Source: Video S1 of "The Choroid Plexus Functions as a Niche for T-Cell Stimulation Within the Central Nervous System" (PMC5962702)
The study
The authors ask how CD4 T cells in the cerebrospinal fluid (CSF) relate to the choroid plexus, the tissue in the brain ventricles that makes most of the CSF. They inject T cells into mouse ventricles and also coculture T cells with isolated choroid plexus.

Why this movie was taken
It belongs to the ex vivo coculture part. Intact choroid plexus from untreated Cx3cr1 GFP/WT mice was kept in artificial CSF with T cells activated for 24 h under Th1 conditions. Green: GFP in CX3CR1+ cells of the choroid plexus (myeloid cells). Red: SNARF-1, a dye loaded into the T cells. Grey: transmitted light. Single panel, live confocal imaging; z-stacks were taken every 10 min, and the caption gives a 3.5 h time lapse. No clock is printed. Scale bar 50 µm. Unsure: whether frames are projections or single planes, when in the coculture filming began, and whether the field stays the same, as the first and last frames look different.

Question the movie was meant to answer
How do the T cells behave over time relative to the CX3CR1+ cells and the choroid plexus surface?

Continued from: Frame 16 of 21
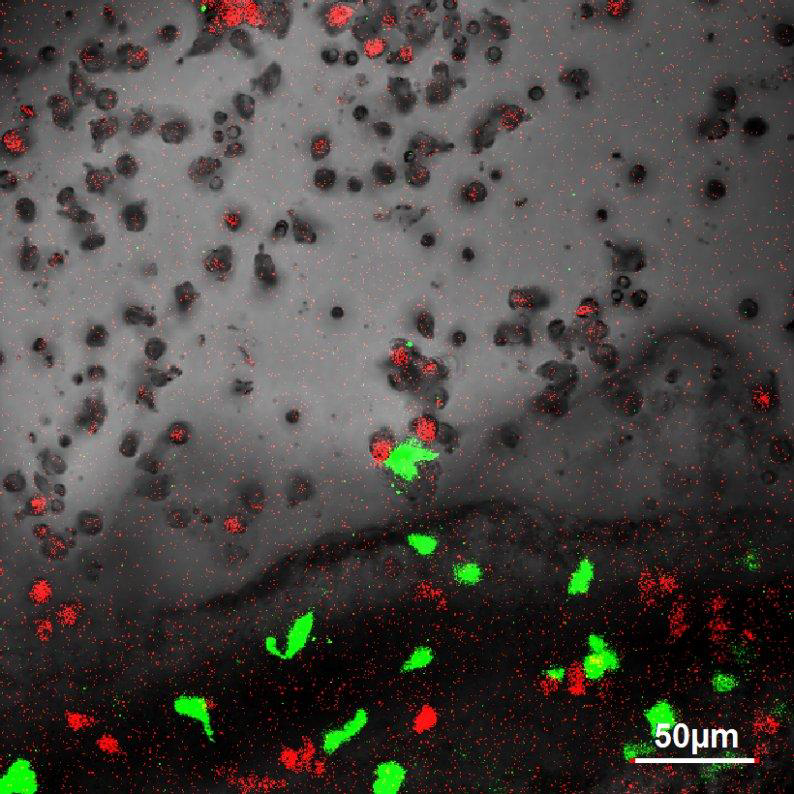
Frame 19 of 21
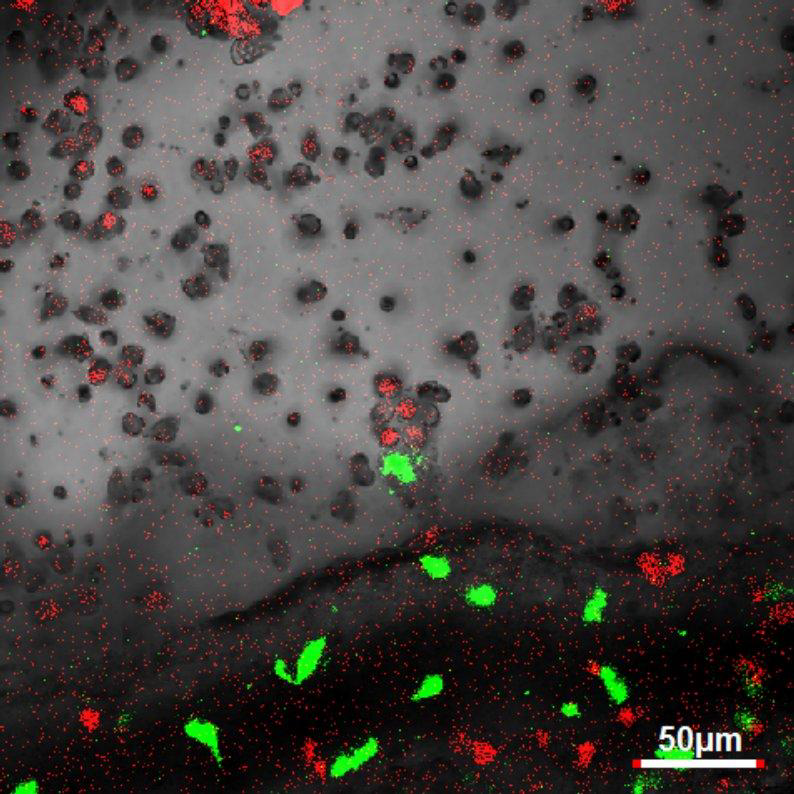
The freed CX3CR1+ myeloid body is holding its place outside the frond while T cells pack against it. The frond slid about 12 µm further away over 30 minutes, but the body shifted only about 5 µm and became ragged-edged, with GFP specks beside it, as if remodelling or fragmenting after tearing loose. The T cell cluster beyond it moved in, so several SNARF-1+ cells now abut its outer side. The two brightly labelled flanking contacts are gone, although cells with little SNARF-1 still lay beside it in transmitted light, so one or both may have dimmed before leaving. Attraction is possible, but so is simple cluster adhesion.

Over the frond, most myeloid cells kept their spacing and travelled with the tissue. T cells are therefore the more mobile partners: one overlapped the myeloid cell nearest the margin for a single time point. Farther along, the grouped myeloid cells broke up: the rounded member that overlapped SNARF-1 disappeared from view, leaving the elongated cell, with T cell signal at its ends, and a small neighbour that had already been separate. Because the rounded cell and its overlap vanished together, moving out of the imaged depth is as likely as loss of contact, and this neither supports nor excludes engulfment.

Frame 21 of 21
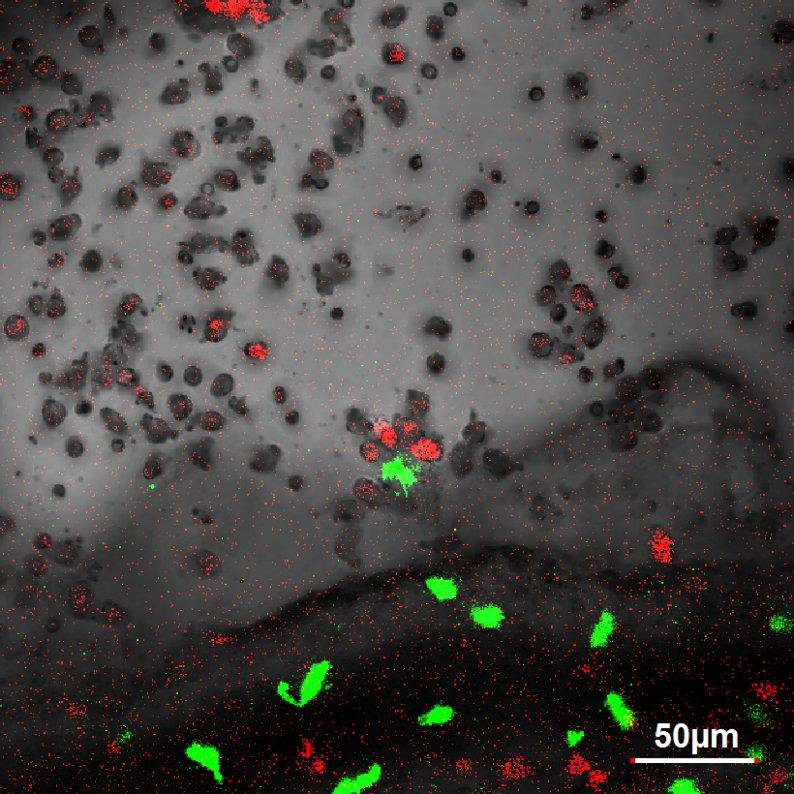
The freed CX3CR1+ myeloid body has become the hub of a T cell rosette. As the frond slid another 9 µm or so away, the body moved only about 2 µm. The T cells on its outer side first opened out, with others lying on both flanks, then closed in again, so several SNARF-1+ cells now press its outer face and others lie toward the tissue. Adhesion to the myeloid cell or a local chemokine could hold them, but similar clusters form without GFP. The body keeps a compact core and has reshaped its fine processes, so remodelling now looks likelier than the fragmentation I suggested.

Over the frond, myeloid cells kept their spacing, while T cells beside one elongated cell stayed put as it slid away; those were apparently neighbours rather than firmly attached partners. T cells around another regrouped, then mostly dispersed. Overall, T cells make mobile, mostly brief contacts at the myeloid cells and margin; clear entry into the tissue was never shown.

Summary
The choroid plexus epithelium normally secretes CSF and forms the blood–CSF barrier, while CX3CR1+ macrophages occupy its stroma and CSF-facing surface. Without blood flow here, Th1-activated T cells meet the tissue mainly from the fluid side.

At 0 min, T cells were scattered in the fluid, with some already overlying the frond and myeloid cells. Over 200 min, T cells crawled and changed partners. Up to about 130 min they also packed into larger fluid clusters where no GFP was visible; some of these later broke up or left view. The frond slid and rotated, carrying most myeloid cells with it. Several of these changed shape, but most were less mobile than the T cells.

One large CX3CR1+ body behaved differently. It bridged frond and fluid by 10 min and was stretched into a strap by 20 min, which suggests adhesion at both ends. T cells touched its tip, shaft and tail. Its tail withdrew around 140 min, and by 150 min it had collapsed from both ends into a compact body off the frond. By 200 min, T cells crowded around the freed body.

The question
The movie answers this partly. T cells are motile and make repeated, mostly brief contacts with CX3CR1+ cells and the epithelial margin (frames 1–14). A few contacts lasted longer: T cells stayed near the large body, although individuals probably changed, and a SNARF-1 core travelled with one myeloid cell (frames 3–13). The most repeated accumulation is at the large body's outer side: cells covered about 70% of the area just beyond it in frames 7–9, 14–16 and 20–21, against about 30% on average elsewhere in the fluid, with sparser spells between.

Selective attraction is not shown, because this is one body, T cells cluster as densely without visible GFP (frames 9–14) and frond sliding creates some overlaps. Some T cells seen over the frond stayed put while it slid past (frames 18–21), so overlap need not mean attachment. Unresolved depth, fading SNARF-1, a step up in its detection at frame 12 and 10-minute gaps prevent reliable tracking. Neither entry into the tissue nor engulfment is demonstrated.

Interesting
1. The large CX3CR1+ body stretched, lost its tissue attachment and persisted as a compact, changing shape (frames 2–21). A surface macrophage may be able to leave the epithelium, and free-floating ventricular macrophages are known in mice (PMC7758622), though frond drift probably supplied much of the force here. I am confident of the detachment but not its cause. Anchoring the frond, omitting T cells and inhibiting myosin would separate these forces.

2. T cells formed clusters away from GFP+ cells. LFA-1–ICAM-1 adhesion, known to cluster activated CD8 T cells (PMC6143661), may contribute. I am fairly sure of the clustering but not the mechanism. LFA-1 blockade and T cells cultured without tissue would test it, while myeloid depletion would show whether the rosette needs its CX3CR1+ hub.

3. Most fluid T cells lost SNARF-1 signal from about 30 min onward although transmitted light still showed them, while several beside the freed body and in one large cluster stayed brighter (frames 14–21). Bleaching, dye loss, pH or height could explain this, and I have low confidence in a physiological cause. Ratiometric SNARF-1 imaging, a stable second label and full z-stacks would distinguish them.

